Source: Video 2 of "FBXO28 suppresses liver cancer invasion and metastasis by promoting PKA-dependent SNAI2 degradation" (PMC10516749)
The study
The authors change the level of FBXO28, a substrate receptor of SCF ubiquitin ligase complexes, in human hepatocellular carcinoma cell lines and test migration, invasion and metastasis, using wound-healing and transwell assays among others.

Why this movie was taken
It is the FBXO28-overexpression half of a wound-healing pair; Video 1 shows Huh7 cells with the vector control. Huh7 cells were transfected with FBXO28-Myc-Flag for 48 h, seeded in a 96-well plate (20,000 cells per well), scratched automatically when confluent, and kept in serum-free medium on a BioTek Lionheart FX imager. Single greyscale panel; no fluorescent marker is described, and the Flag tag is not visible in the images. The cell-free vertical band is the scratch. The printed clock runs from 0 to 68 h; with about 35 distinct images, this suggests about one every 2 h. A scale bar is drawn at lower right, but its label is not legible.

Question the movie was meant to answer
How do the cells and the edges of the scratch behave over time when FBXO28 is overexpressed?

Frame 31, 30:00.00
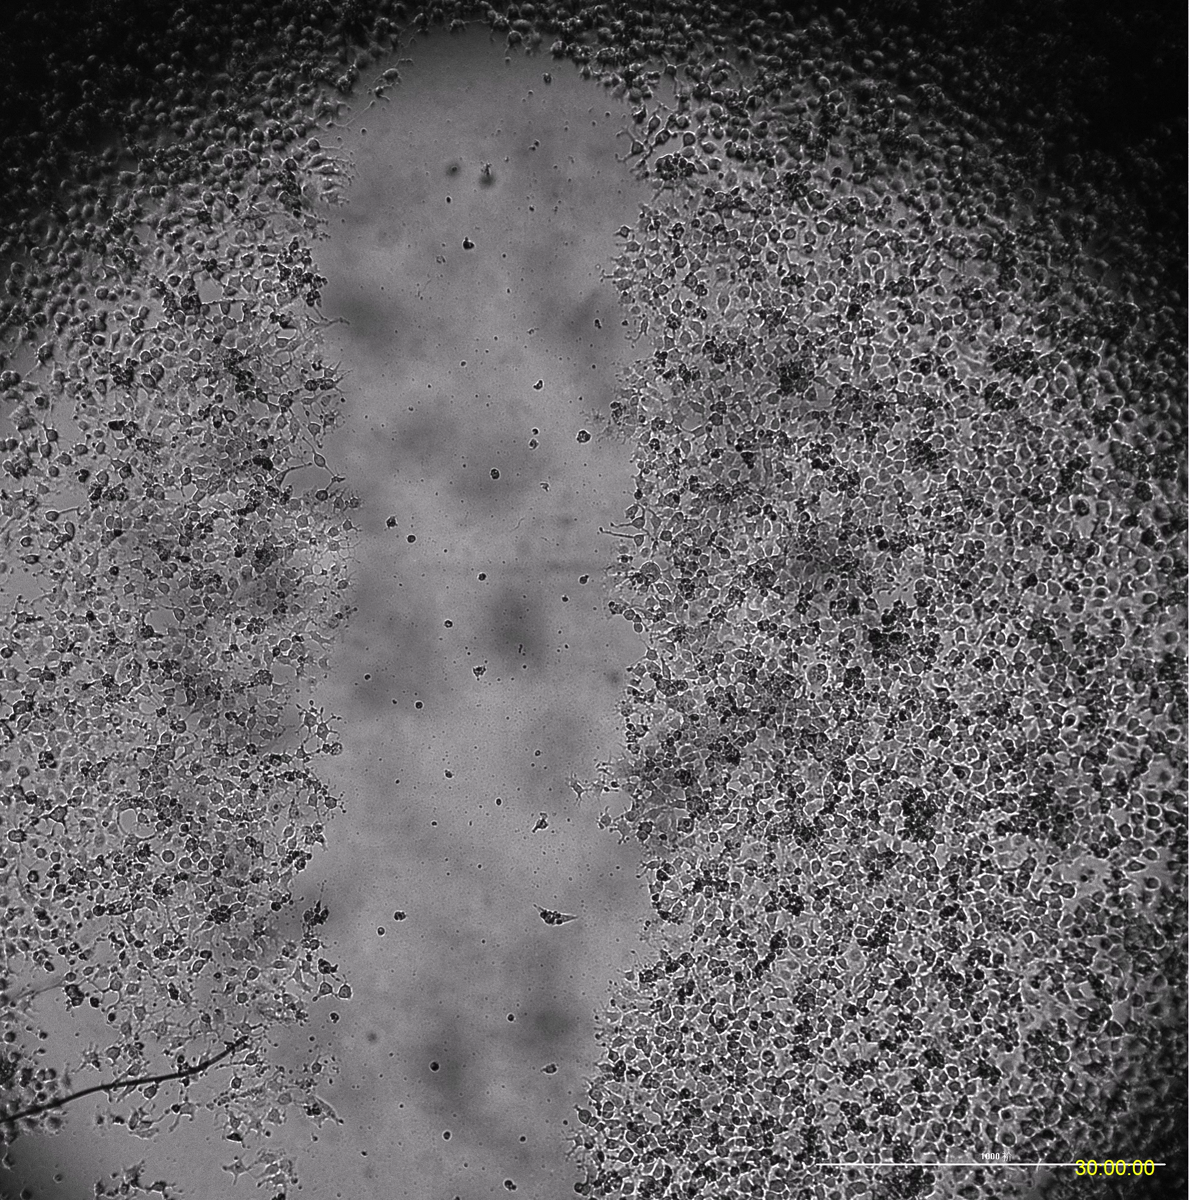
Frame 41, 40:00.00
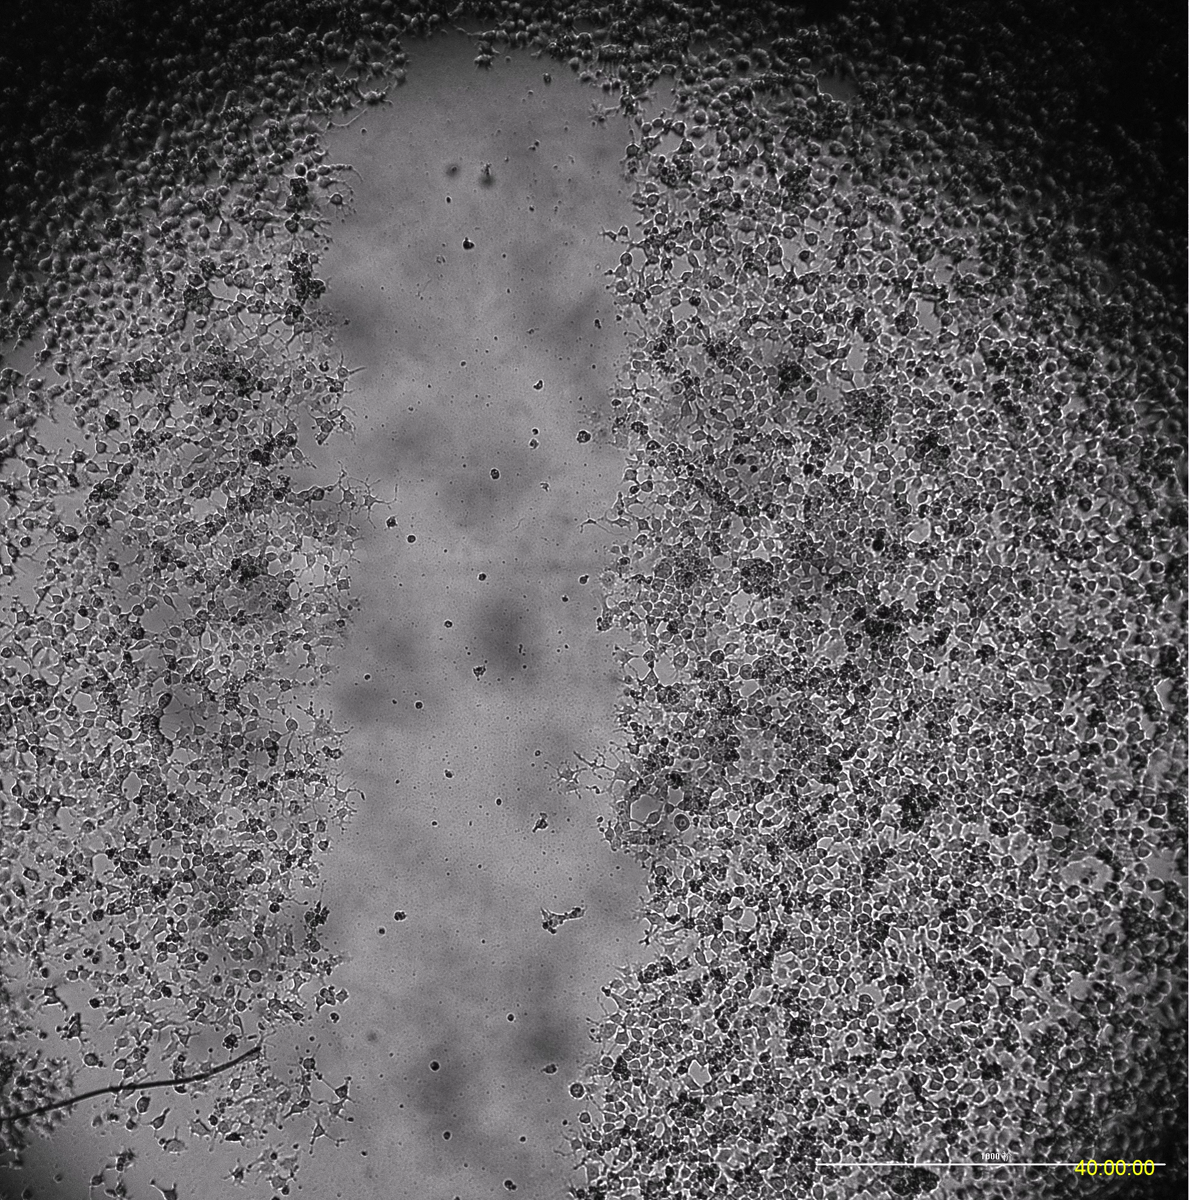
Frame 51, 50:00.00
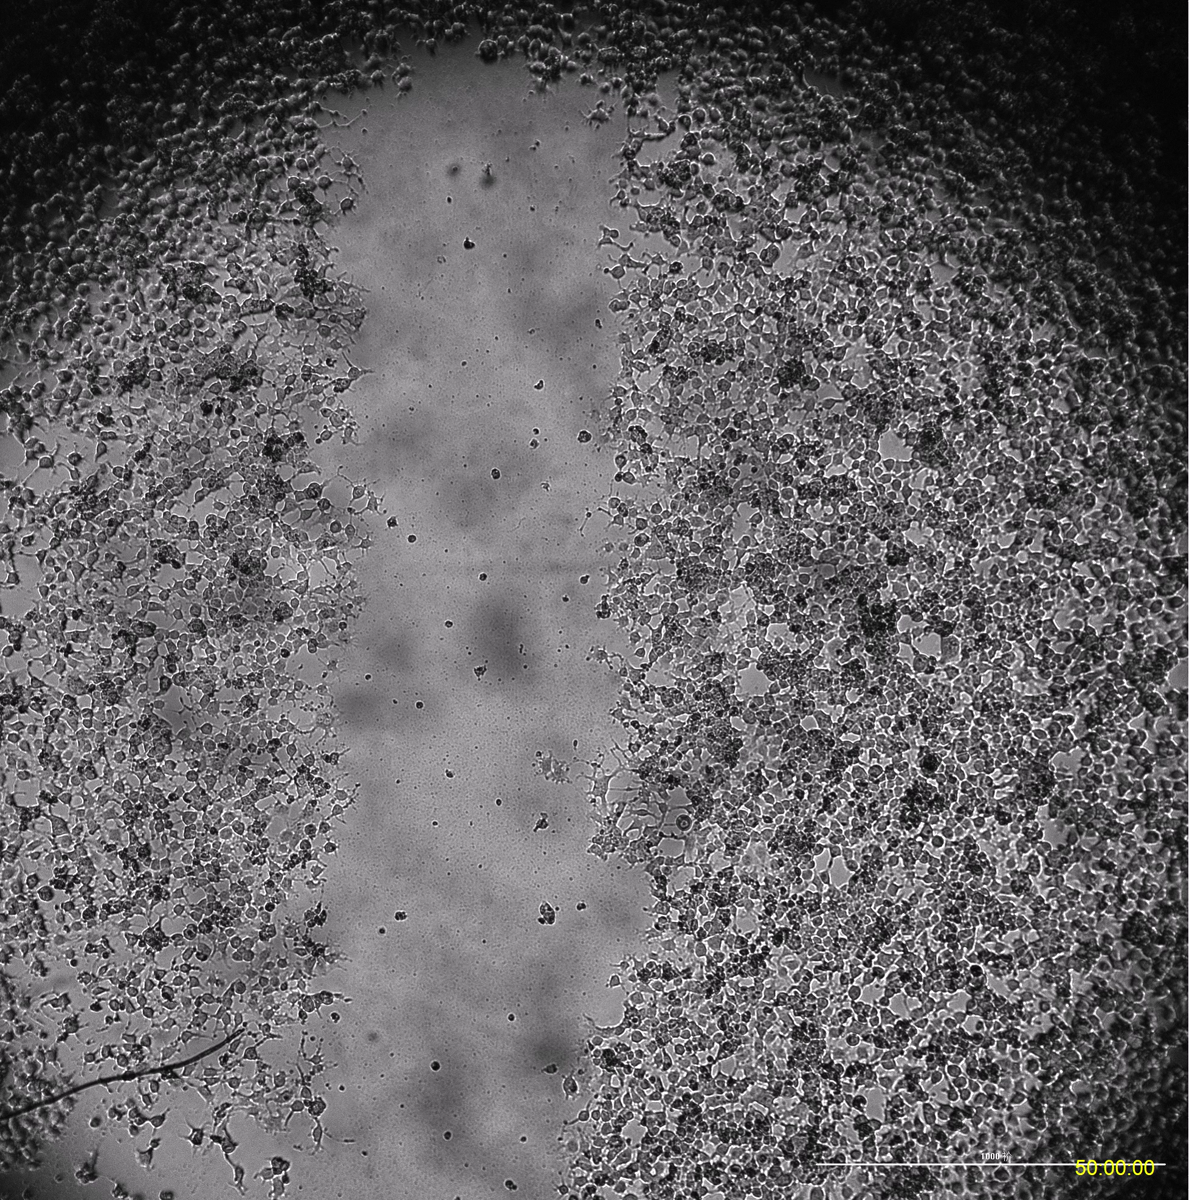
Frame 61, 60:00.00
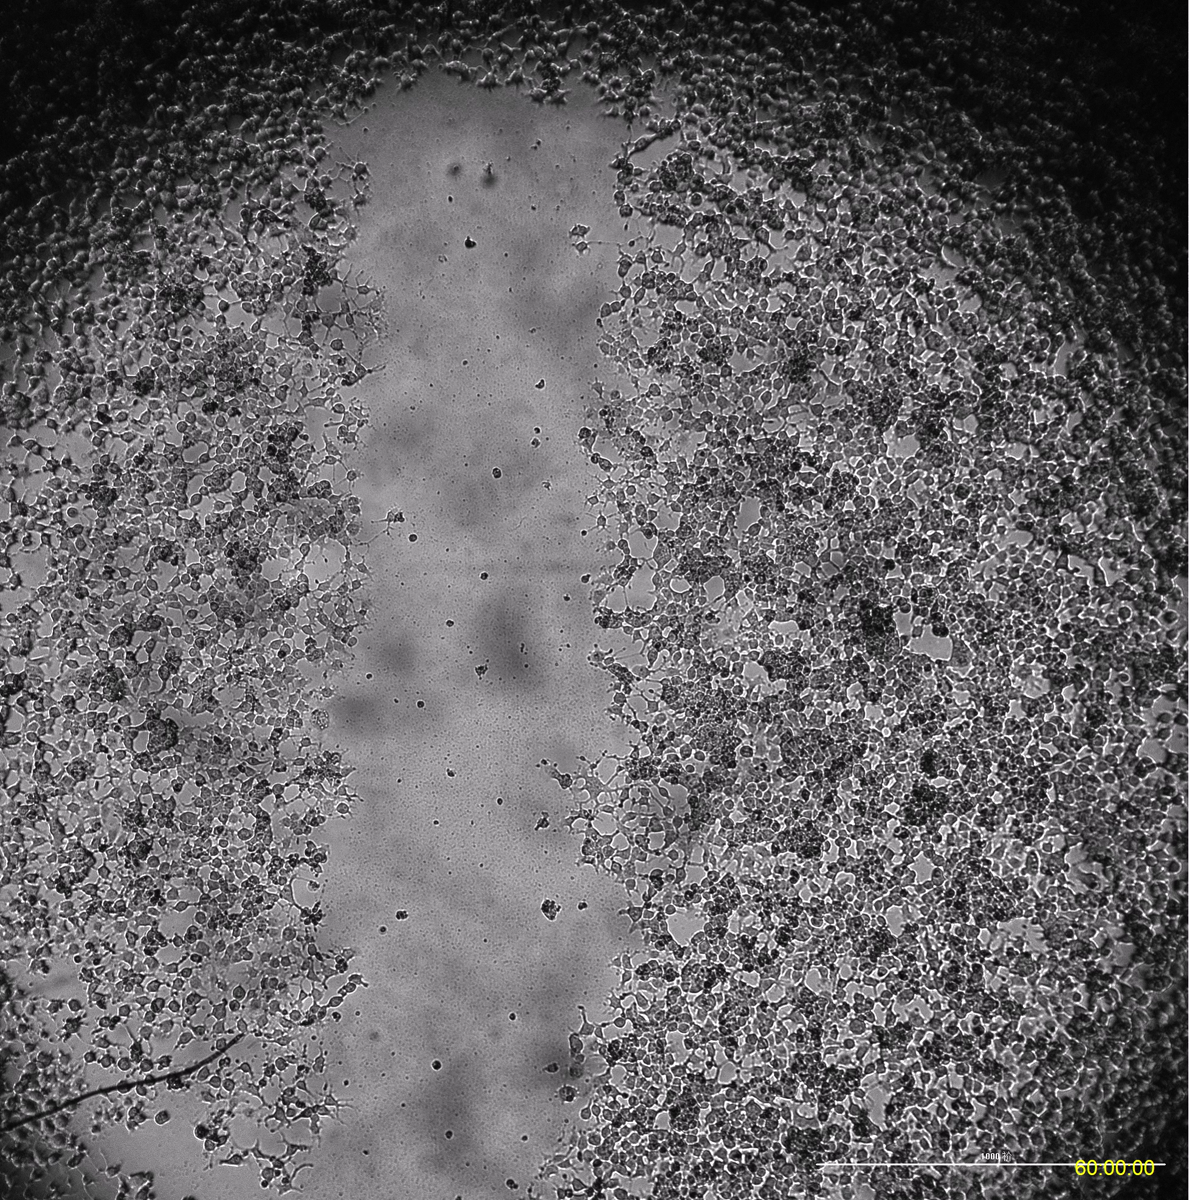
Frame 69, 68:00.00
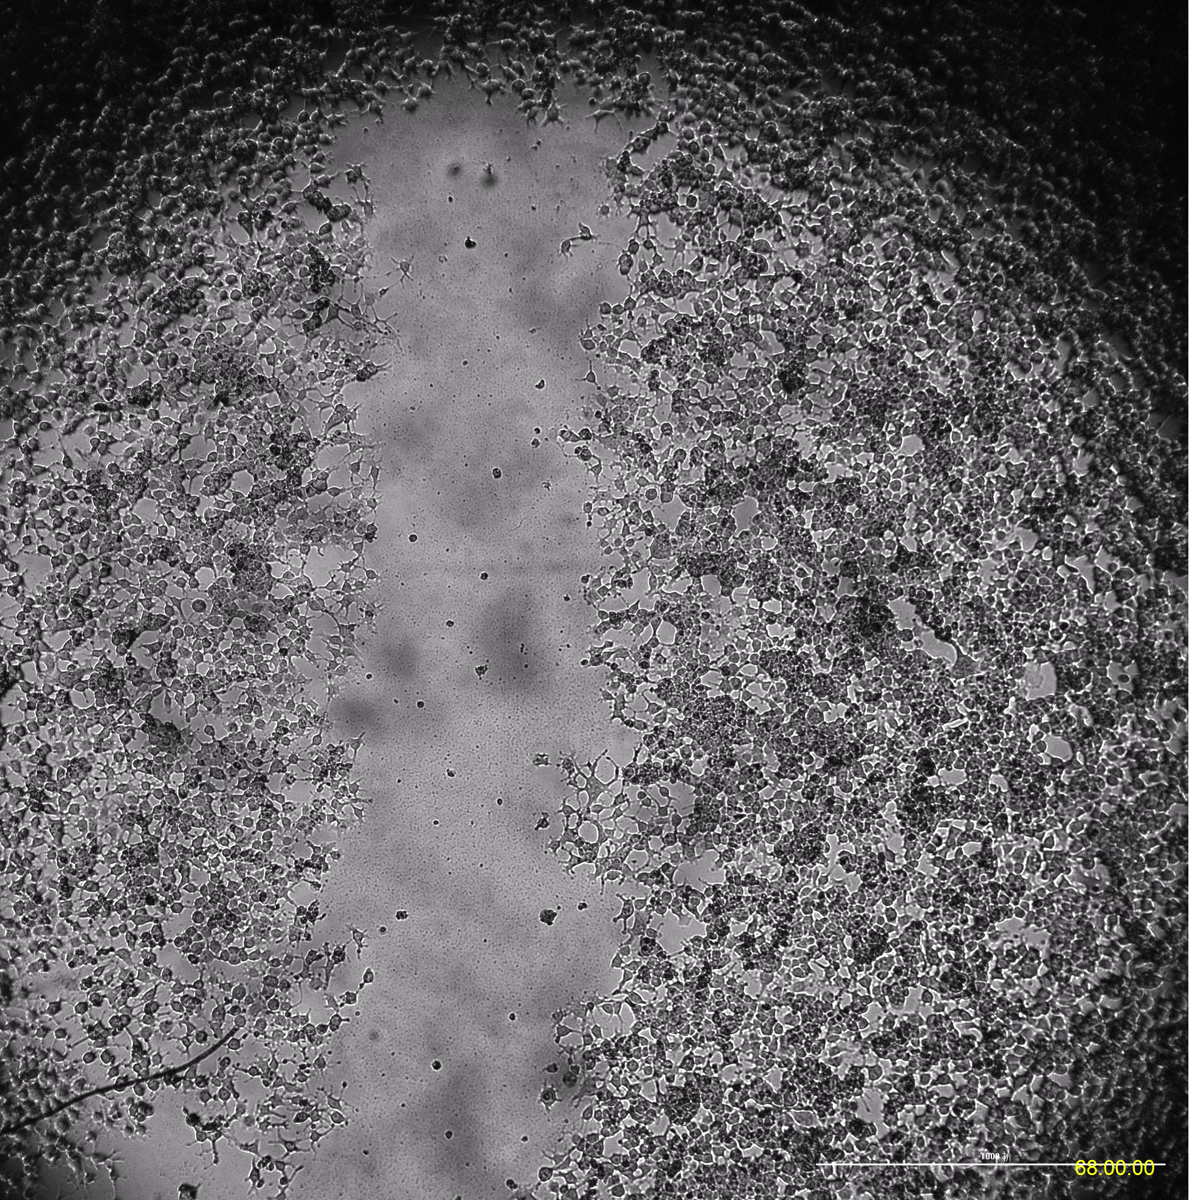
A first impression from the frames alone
The layer breaks into cell-rich mounds and smooth-rimmed holes, resembling active dewetting. Seen: dark rounded cells, scattered at first, gather into separate clumps by about 30-40 h. From about 40 h smooth-edged bare holes open between cells that stay joined, then lengthen, merge or shrink. By 68 h this bank is a mesh of crowded strands and mounds around bare plastic, far from the scratch as well as near it. Known from other work: cell sheets can dewet when junctional and contractile tension exceeds adhesion to the substrate. Inference: the layer may be shifting from a spread sheet toward compact aggregates, which would oppose closure without the cells losing motility. Cell death, serum-free stress or transfection toxicity could also seed holes, and the vector layer shows smaller, mostly late openings, so FBXO28 specificity is not shown.

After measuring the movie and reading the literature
Holes open in liver-cell layer behind scratch
In the one FBXO28 well shown, clean bare holes open from about 36-40 hours in the crowded bank of cells behind the scratch (31 large holes at 68 hours against 2 in the same bank of the single control well); what opens them was not tested and could be read in only 7 of 10 holes sampled, 4 showing cells drawing apart and 3 a rounded dark cell beside the hole.

What is missing comes first: no death dye, no tension or adhesion test, no replicate and no density-matched control. The cause of what is seen is untested.

Seen: behind the scratch, the denser bank of the FBXO28 well starts as spread cells with scattered dark round ones. From 36-40 h clean, bright-rimmed holes open between cells that stay joined; some lengthen and merge, others close. Large openings number 8-16 up to 36 h, partly flat cells and old gaps, and 31 at 68 h; the same bank of the one vector well has 2. The rise survives added noise. Yet the detector was the sixth tried, many small late vector holes escape it, and in the left banks the two wells have similar numbers of openings (28 and 30 at 68 h).

The claim of clumps is weaker. Dark material increases, but its coarse patchiness hardly changes; only relative to a shuffled null does clumping rise, and in both wells. Mounds cannot be judged in one focal plane.

How do holes open? Of ten randomly sampled from 26 larger new ones, four showed cells drawing apart, three had a rounded dark cell beside them and three were unclear. One traced hole was the footprint of a single large cell that rounded up, and it later closed. Between 30 and 68 h flow diverges where the layer ends up bright (r = 0.45, beyond the shift null) in FBXO28 and not in vector, although opening holes themselves produce divergence. Drawing apart is thus seen for some holes. Dewetting of the sheet, single-cell rounding and death remain open.

Is it due to FBXO28? That cannot be said. The FBXO28 layer is sparser and patchy at time zero and the vector right bank is tight. Density is the leading reason for the difference between the wells.

The source paper plots wound width in Fig. 1A, probably from this well among others, and the passages read do not mention holes. Its supplement was unavailable. Reported E-cadherin gain would fit a more cohesive sheet, but that is inference. The nearest work opened is the smooth-muscle study in which contractile sheets open holes and retract into clusters; a model covers holes in epithelial layers. What remains new is a description in one well. It is still a useful caution: wound width alone does not show what the layer behind the edge is doing.

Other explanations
1. Starting density explains the difference between wells: about 0.65 (compatible with any opening mechanism). For: bare patches at 0 h in the FBXO28 left bank; the vector right bank is tight and its cells look smaller later; the vector left bank, which also has bare areas at 0 h, has about as many openings as the FBXO28 left bank. Against: the authors report no change in cell number or viability, though without a scratch and not in this well. Density was not measured cell by cell here.

2. Death or detachment leaves the holes: about 0.25 as main cause. For: 3 of 10 sampled holes had a dark rounded cell beside them, as did the hole; serum-free medium after transfection; dark area rises in both wells. Against: no cell was seen leaving in the 10 sampled holes, but 2 h sampling could miss it; ATPlite reported unchanged by the authors. No dye, so untested.

3. Rounding of single oversized flat cells, not sheet tension: about 0.4, overlapping the best reading. For; a large vector hole opens beside a large round cell. Against: a check, a hole enlarging among ordinary cells.

4. Display or focus artefact: below 0.05 for the holes. Grain and contrast rise in both wells, but individual holes persist, merge and close.

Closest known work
Nearest opened: PMC10008632. Smooth muscle sheets on fibronectin-coated glass spontaneously open holes by contractility, then retract into 3D clusters, modelled as fracture followed by active dewetting. Same: holes first, no applied force, local density fluctuations. Differs: far larger and complete clusters, measured mechanics, other cell type; here holes are small and partly reversible, and mechanics are unknown.

PMC13469578 (opened): model of spontaneous hole formation in monolayers; cites MDCK work (Sonam et al. 2023) with holes on soft but not stiff substrates. Same: interior holes without a wound. Differs: plastic plate here, no nematic analysis.

Abstract only: PMC11525174 (rupture of suspended monolayers), PMC5070735 (SNAI2 knockdown increases HCC sphere and soft-agar growth), PMC5585316 (Huh7 spheroids). Seen only as references in PMC10008632: Perez-Gonzalez 2019, Douezan 2012.

What is left as new: only the description of such holes behind the scratch in one FBXO28 Huh7 well. No paper found links FBXO28 to holes, in a limited search.

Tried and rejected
Hole detectors in checks confounded flat cells with bare plastic, or missed or split visible holes; a check's looser setting gave an almost flat area (2.3% to 2.8%) with large openings 12 to 22. In a check a spike-in recovered 70-100% of artificial 9 px holes, almost no 6 px ones in most frames, yet real visible holes were missed, so its near-zero counts are discarded. A check is the version used; it was chosen after seeing the failures of the others, so it carries a selection risk. My first wording, that most holes open by living cells drawing back, was dropped: the sampled count is 4 of 10. Duplicate frames, brightness and noise were checked and do not explain the holes.

